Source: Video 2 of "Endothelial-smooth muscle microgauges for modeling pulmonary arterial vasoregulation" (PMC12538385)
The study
The authors seed human pulmonary artery cells in collagen I gel into PDMS microwells (0.9 × 0.5 mm), each containing flexible pillars, and use pillar bending to measure the force of the resulting microtissues. They use this as a small model of the pulmonary artery wall.

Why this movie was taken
It follows individual cells during tissue assembly in the triculture: pulmonary arterial endothelial cells (PAEC), pulmonary arterial smooth muscle cells (PASMC) and human dermal fibroblasts (HDF), seeded at about 5:4:1. No drug or flow is mentioned. It is one 3D rendering of confocal stacks (10x). PAEC and PASMC carry SpyFast cytoskeletal dyes; HDF are unlabelled. Grey spheres and tracks are PAEC, red ones PASMC. The underlying fluorescence appears blue and magenta; the paper does not say which dye each colour is. The pillars are not labelled. Frames every 15 min; printed clock 0 to 17.5 h. Scale bar 80 µm.

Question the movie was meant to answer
How do the endothelial and smooth muscle cells move while the tissue assembles, and do the two types differ in path, speed or position?

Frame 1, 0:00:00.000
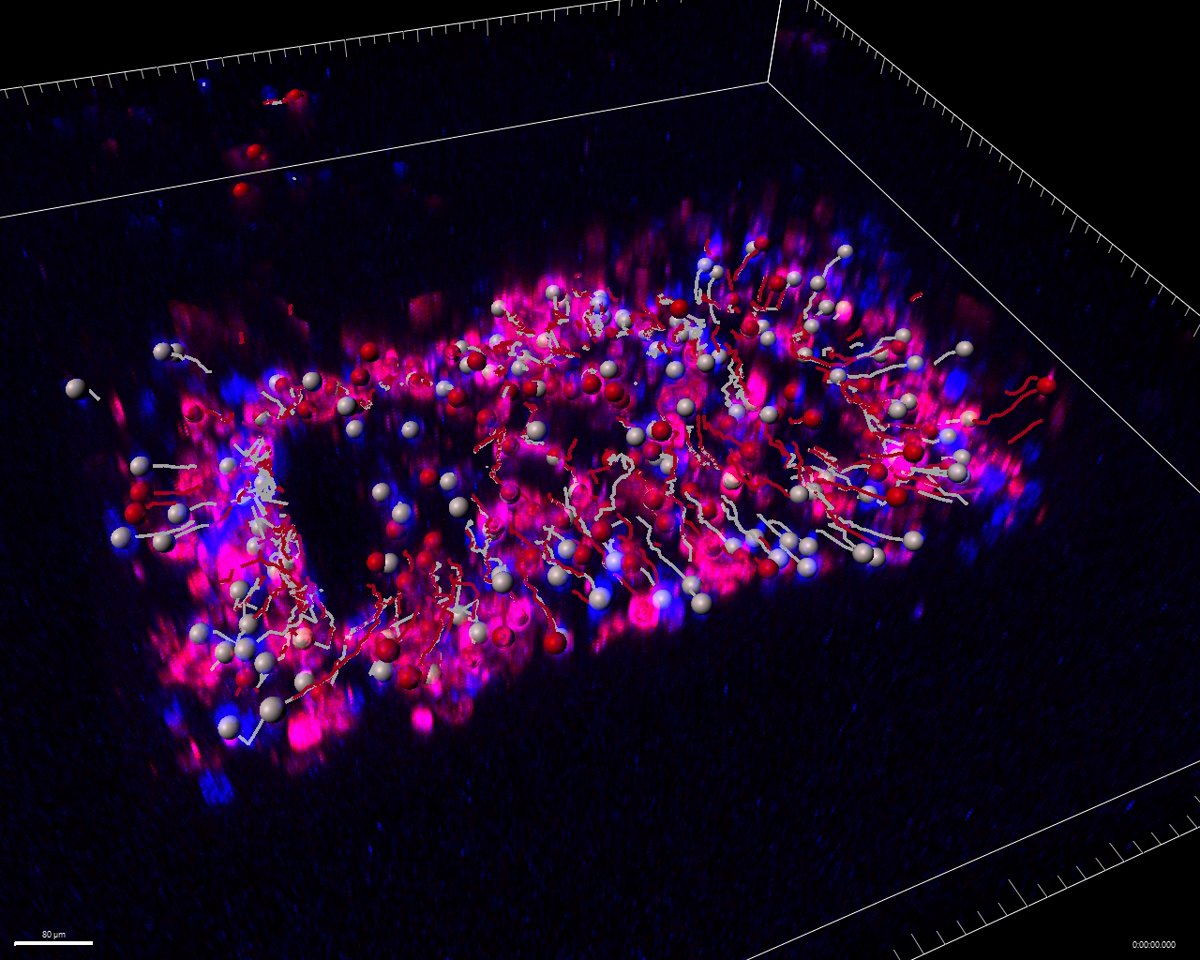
The system is a young pulmonary artery wall mimic: endothelial cells, smooth muscle cells and a minority of fibroblasts suspended in collagen I around flexible pillars. In gels like this, cells normally spread, grip fibrils through integrins and pull with actomyosin. The collagen compacts and carries cells with it, while pillars resist and anchor the tissue. Fibroblasts are often strong compactors, but they are unlabelled here, so their share cannot be seen. The tracking asks whether PAEC and PASMC travel differently or sort into separate positions, as in an artery, or move together.

At time zero the tissue is loose and unsorted. PAEC and PASMC are intermingled throughout a broad mass that roughly fills the well's footprint, and many labelled cells look rounded, as expected soon after seeding, though 10x resolution limits shape. The dark, squared-off gap in the cell mass, and perhaps the smaller one at the opposite end, are probably where unlabelled pillars exclude cells; spheres appearing inside may lie at other depths.

The tracks are already drawn, so they probably show each cell's later path. Many peripheral cells of both types sit at the outer ends of inward-pointing tracks, which predicts shared compaction, while tangled tracks beside the large gap suggest local, confined movement there.

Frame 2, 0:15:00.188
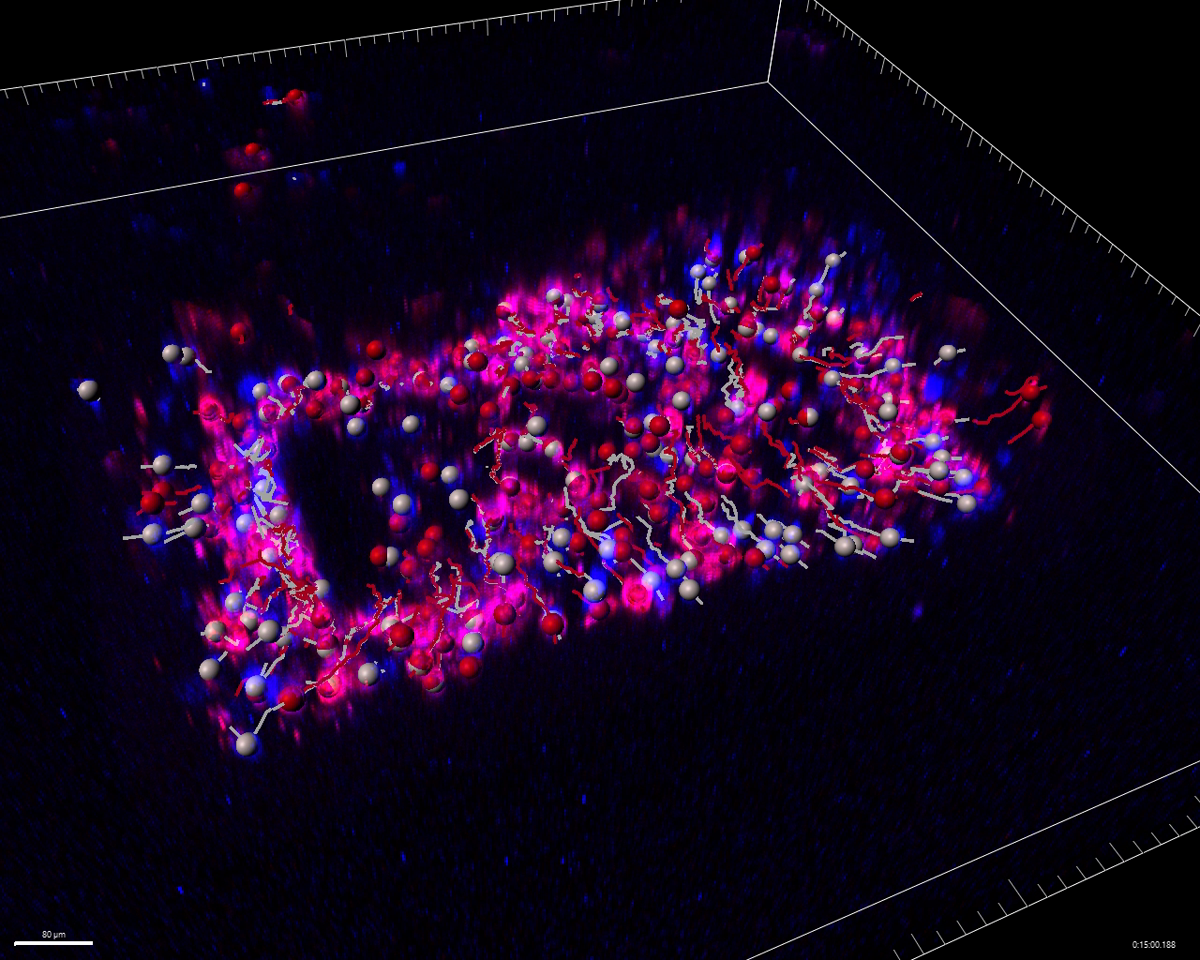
The microtissue has begun to compact, and its edge is moving first. Outlying PAEC and PASMC at both ends, with PAEC along the near side, advance inward by roughly 15 to 30 µm in 15 minutes. Opposite edges converge while the few cells outside the tissue barely move, so this is not stage drift. The pace is faster than usual for single cells crawling through collagen, so the cells are probably being carried by a shrinking matrix, pulled by actomyosin in many cells at once. The fibroblasts' share remains hidden.

Cells around and within the large gap hardly shift, and the gap keeps its shape, as expected if a pillar anchors the matrix there. Labelled cells at that end now form a narrower, denser band against it.

Edge cells have moved along the tracks drawn at time zero, which confirms those as later paths. Neighbouring PAEC and PASMC move in similar directions by similar distances, with no sign of sorting yet.

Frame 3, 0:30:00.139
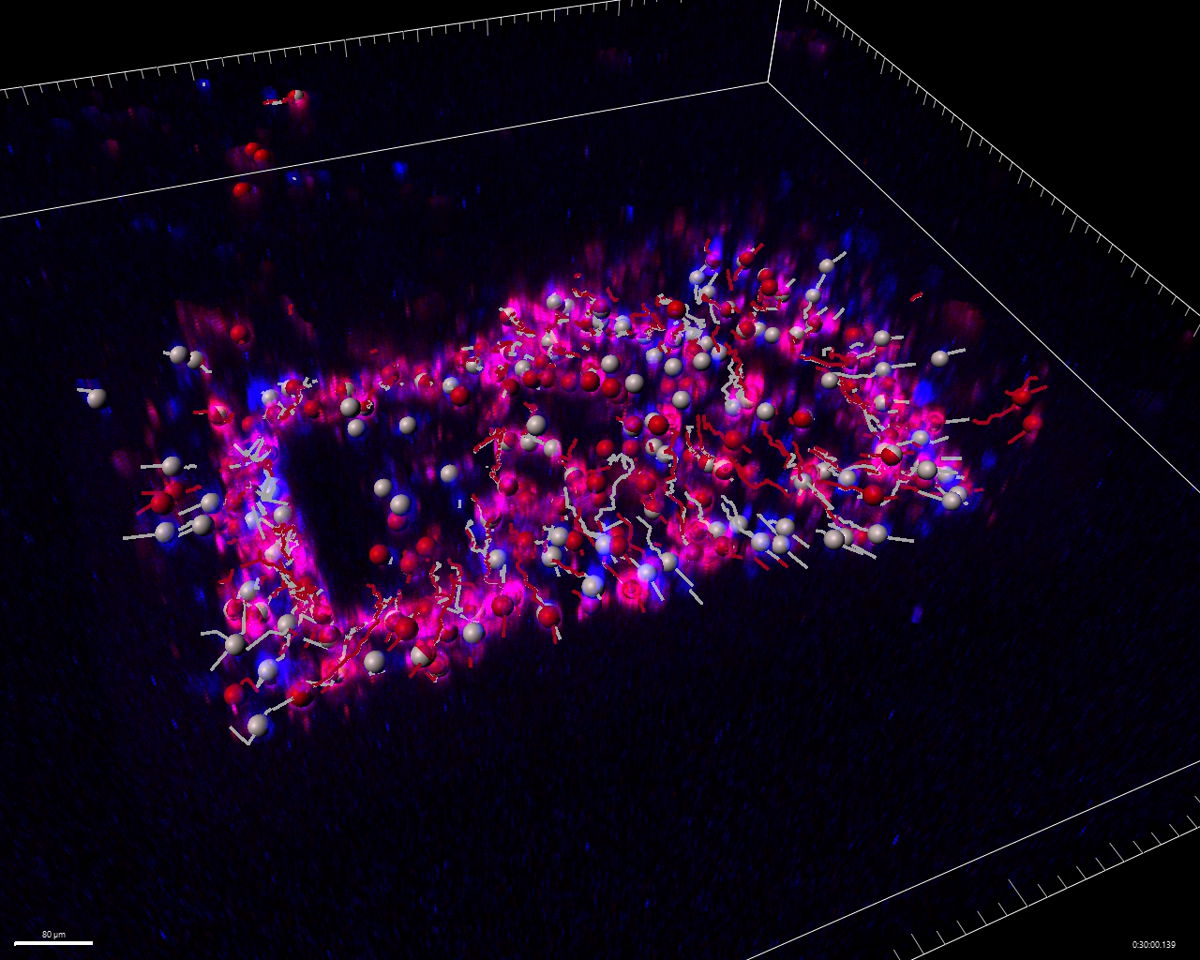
The tissue is still compacting from its margins, and the pull now clearly reaches beyond the dense cell mass. Outlying PAEC past the large gap, including the most isolated one, and PASMC beyond the opposite end all move inward by about 10 to 15 µm. Because these scattered cells move along roughly straight paths, they are probably embedded in collagen continuous with the tissue and towed by it. The distant PASMC outside the well area barely move.

The free corner beside the large gap closes faster. PAEC there travel roughly 20 to 35 µm diagonally inward, and the outermost one turns after first moving along the margin. A corner is probably drawn in from both sides and is less restrained than matrix held against a pillar. The gap itself keeps its shape, consistent with anchorage.

A PASMC nearer the gap moves less than its PAEC neighbours, but position could explain that. PAEC and PASMC remain mixed.

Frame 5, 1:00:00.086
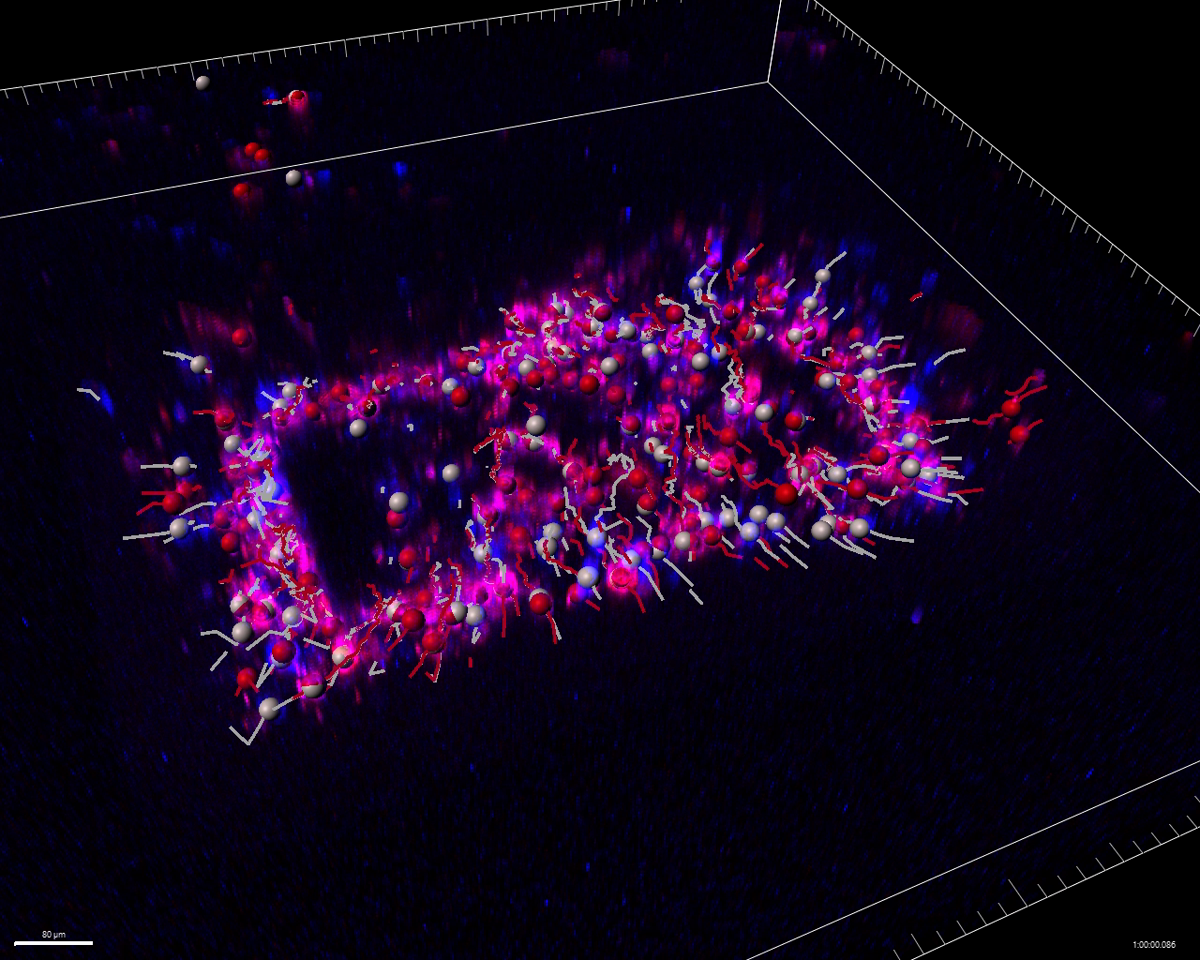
The microtissue keeps compacting, but more slowly. Scattered PAEC and PASMC beyond the large gap now cover only about 10 to 15 µm in 30 minutes, a distance outlying cells covered in 15 minutes before. The PAEC at the free corner moves about 15 µm in the first half of this interval and only about 5 µm in the second. Cell contraction is probably meeting growing resistance as collagen densifies and tension builds against the pillars. The gap holds its shape, which fits anchorage.

The two PASMC beyond the opposite end and PAEC on the near side still move inward by roughly 15 to 20 µm, so slowing is uneven, but both types share it.

Several spheres vanish, including some of those in the gap and the most isolated PAEC, whose fluorescence remains nearby; a PAEC and two PASMC deeper in the gap persist. This is probably track loss rather than cell death. At the corner PAEC and PASMC markers come to overlap on two courses, one a PAEC joined by a PASMC and one the reverse, perhaps touching cells or ambiguous identification, so small PAEC-PASMC differences there are unreliable.

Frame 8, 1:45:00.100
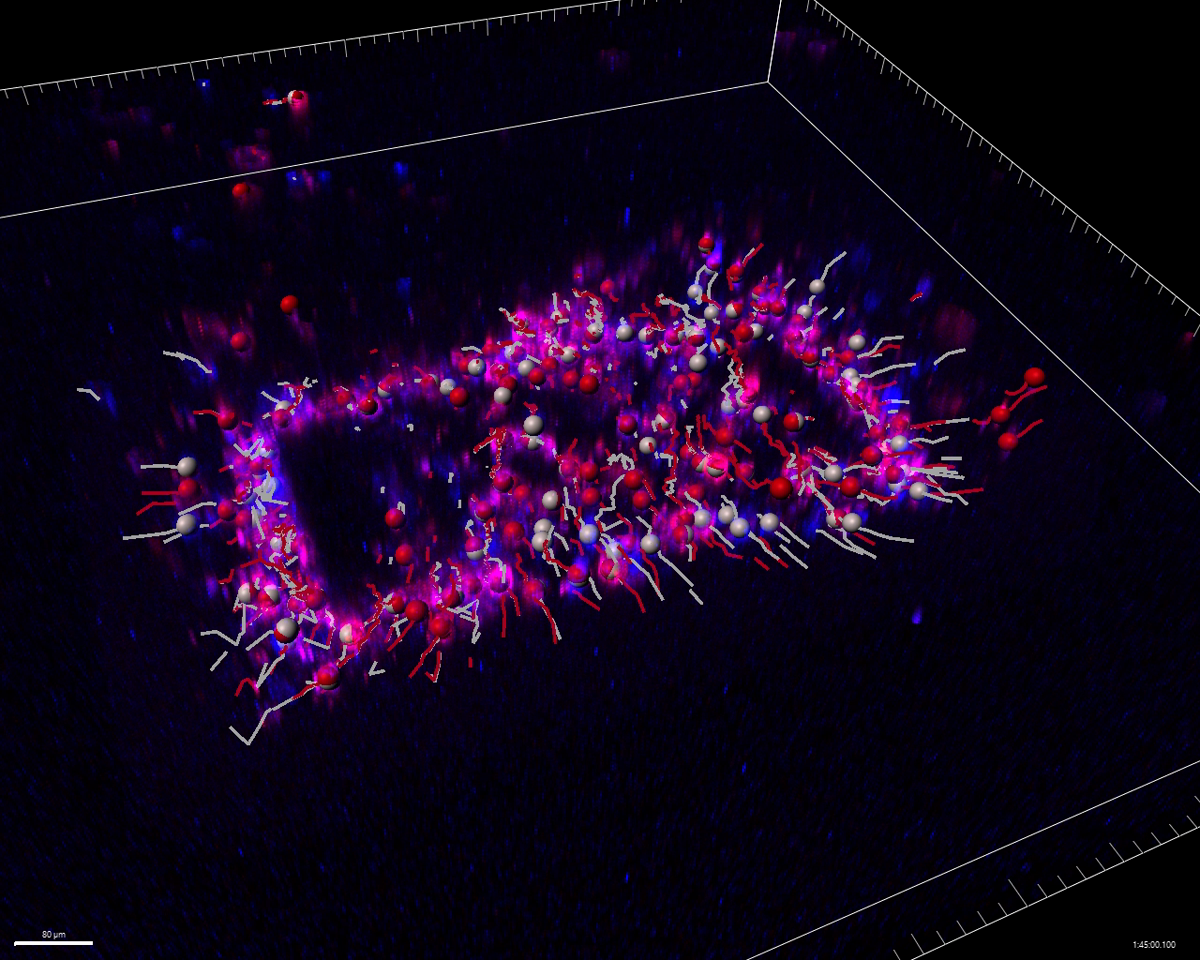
Compaction is settling into a slower phase, most clearly at the end beside the large gap. Two outlying PAEC there advance only about 5 to 10 µm in 45 minutes, less than they covered in the previous 30; the PASMC between them moves roughly 15 µm. At the opposite end, the outlying PASMC pair and PAEC at the tissue margin still come in by about 10 to 15 µm. The fast collapse of loose gel is probably giving way to slower contraction against denser collagen, sooner where the gap holds its shape; the inward motion still under way does not show forces in balance.

Such speeds are now within the range of single-cell crawling in collagen, so speed alone no longer argues for towing; the parallel inward paths still do. The corner PASMC continues about 15 to 20 µm toward the tissue along the gap's near side, where crawling could contribute.

Both types share the slowing and remain mixed. More PAEC markers disappear within the gap while PASMC markers persist, but lost tracking and dimming dye make this weak evidence for sorting.

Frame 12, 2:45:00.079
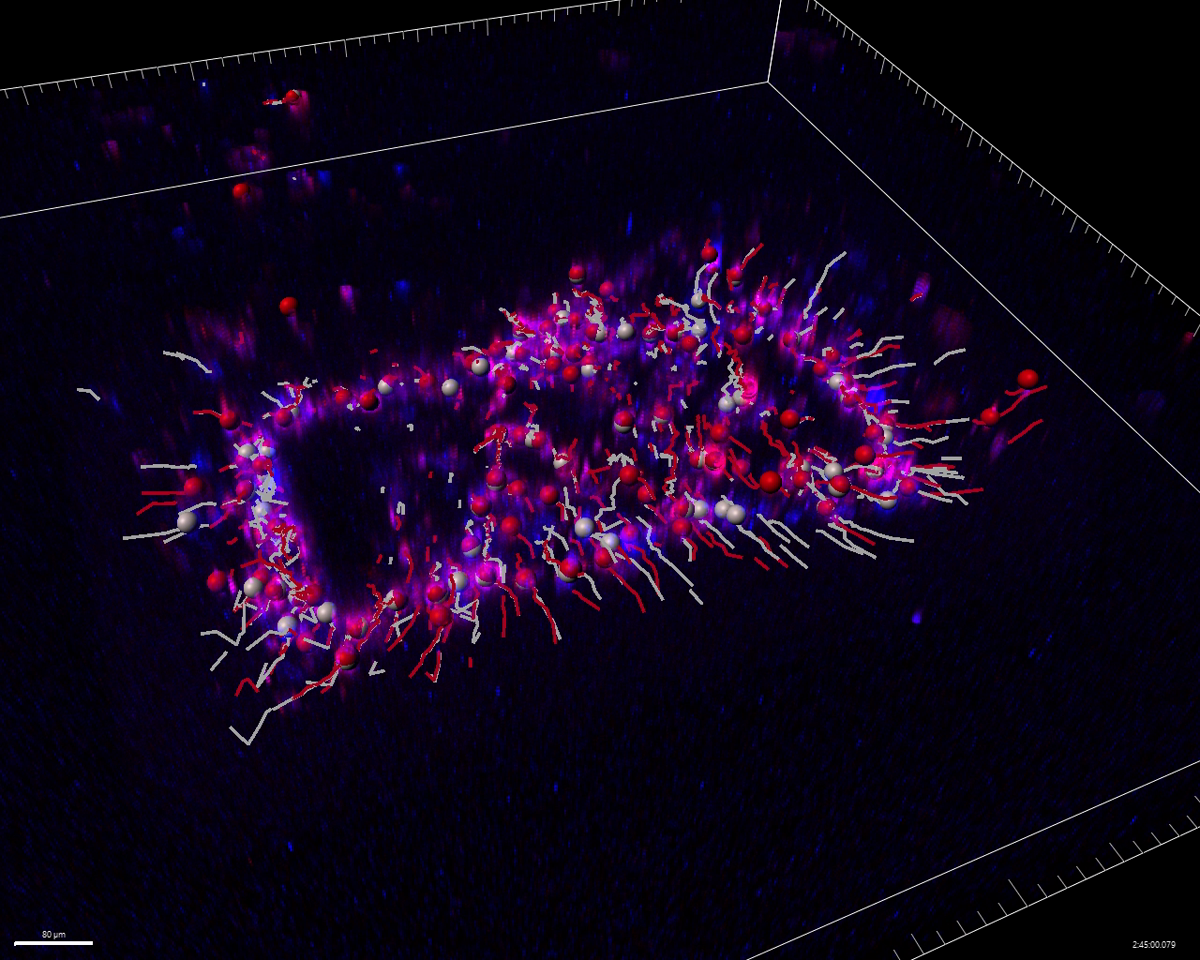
The microtissue is now tightening slowly, with the end beside the large gap nearly at rest. In an hour the remaining outlying PAEC there moves only a few micrometres and its neighbouring PASMC about 5 to 8 µm. At the opposite end, the outlying PASMC come in by about 7 to 11 µm and near-side PAEC by about 8 to 14 µm. Inward motion continues in both types, consistent with residual contraction against stiffer collagen, more strongly restrained near the probable pillar.

The corner PASMC is the exception. It keeps roughly its earlier pace, covering about 30 µm along the gap's edge to join the dense rim, while nearby outliers almost stop. It could be crawling along aligned matrix or drawn by locally stronger contraction; one cell cannot show a PASMC-specific behaviour.

The two PASMC markers within the gap have now also disappeared, so their earlier persistence no longer hints at sorting. PAEC and PASMC remain mixed in the rim and core.

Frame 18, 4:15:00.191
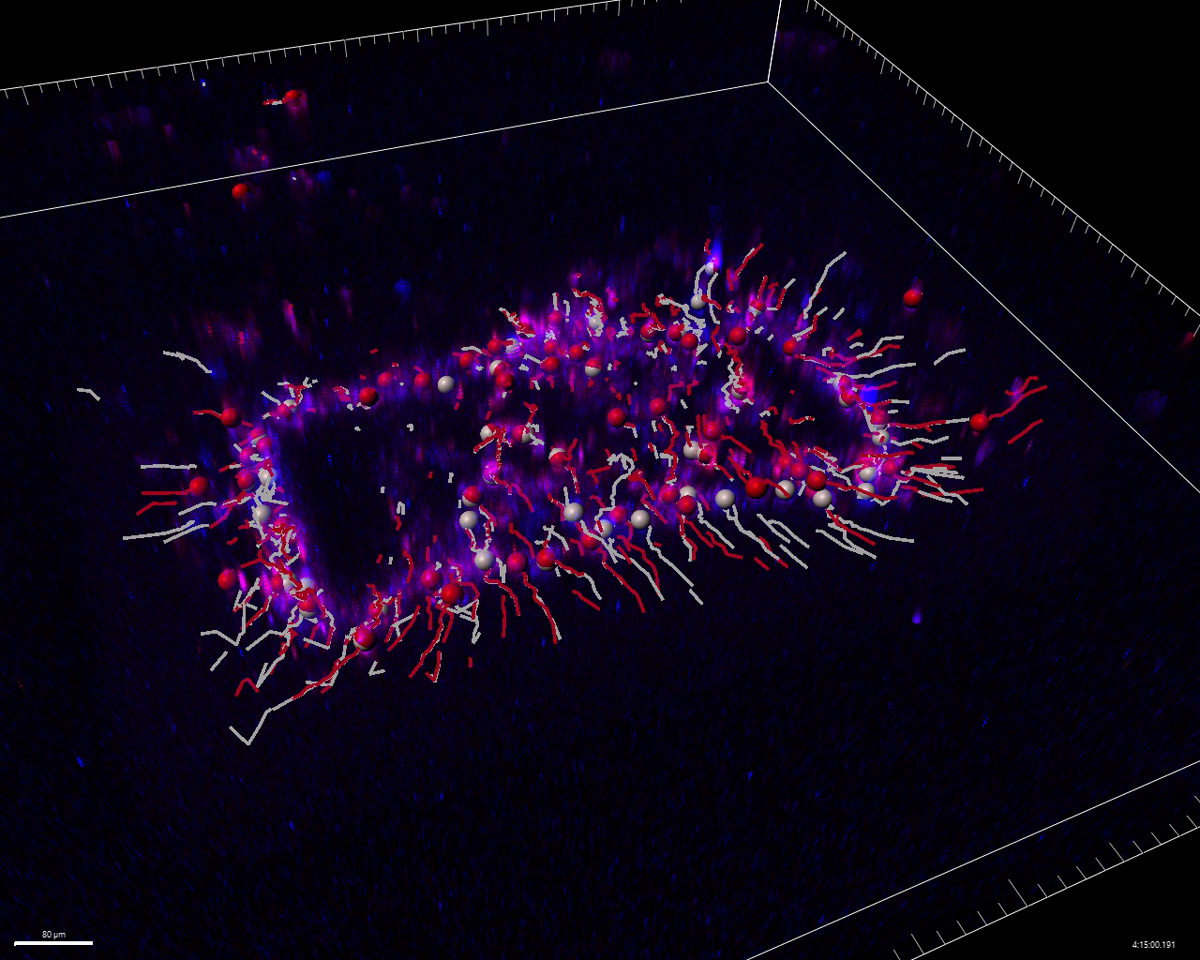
The microtissue is still tightening slowly, now most visibly along its near side. Over 90 minutes PAEC and a neighbouring PASMC there both come in by about 15 to 20 µm, drifting along the margin toward the large gap as well. This pace matches the previous hour's, so contraction has not stalled. Shared direction and distance still favour towing by collagen over type-specific crawling. The outlying PASMC at the far end advances about 12 µm, whereas two PASMC beside the large gap move only a few micrometres or less, consistent with pillar restraint.

The corner PASMC covers about 25 µm, slower than before. It probably meets denser matrix at the rim, making it less exceptional.

Labelled cells outline the smaller gap, which keeps its place and weakly supports a second pillar. Fluorescence dims and more markers vanish, probably through bleaching and lost detection. Several PAEC and PASMC markers overlap, from touching cells or ambiguous identification, so sorting cannot be judged from counts.

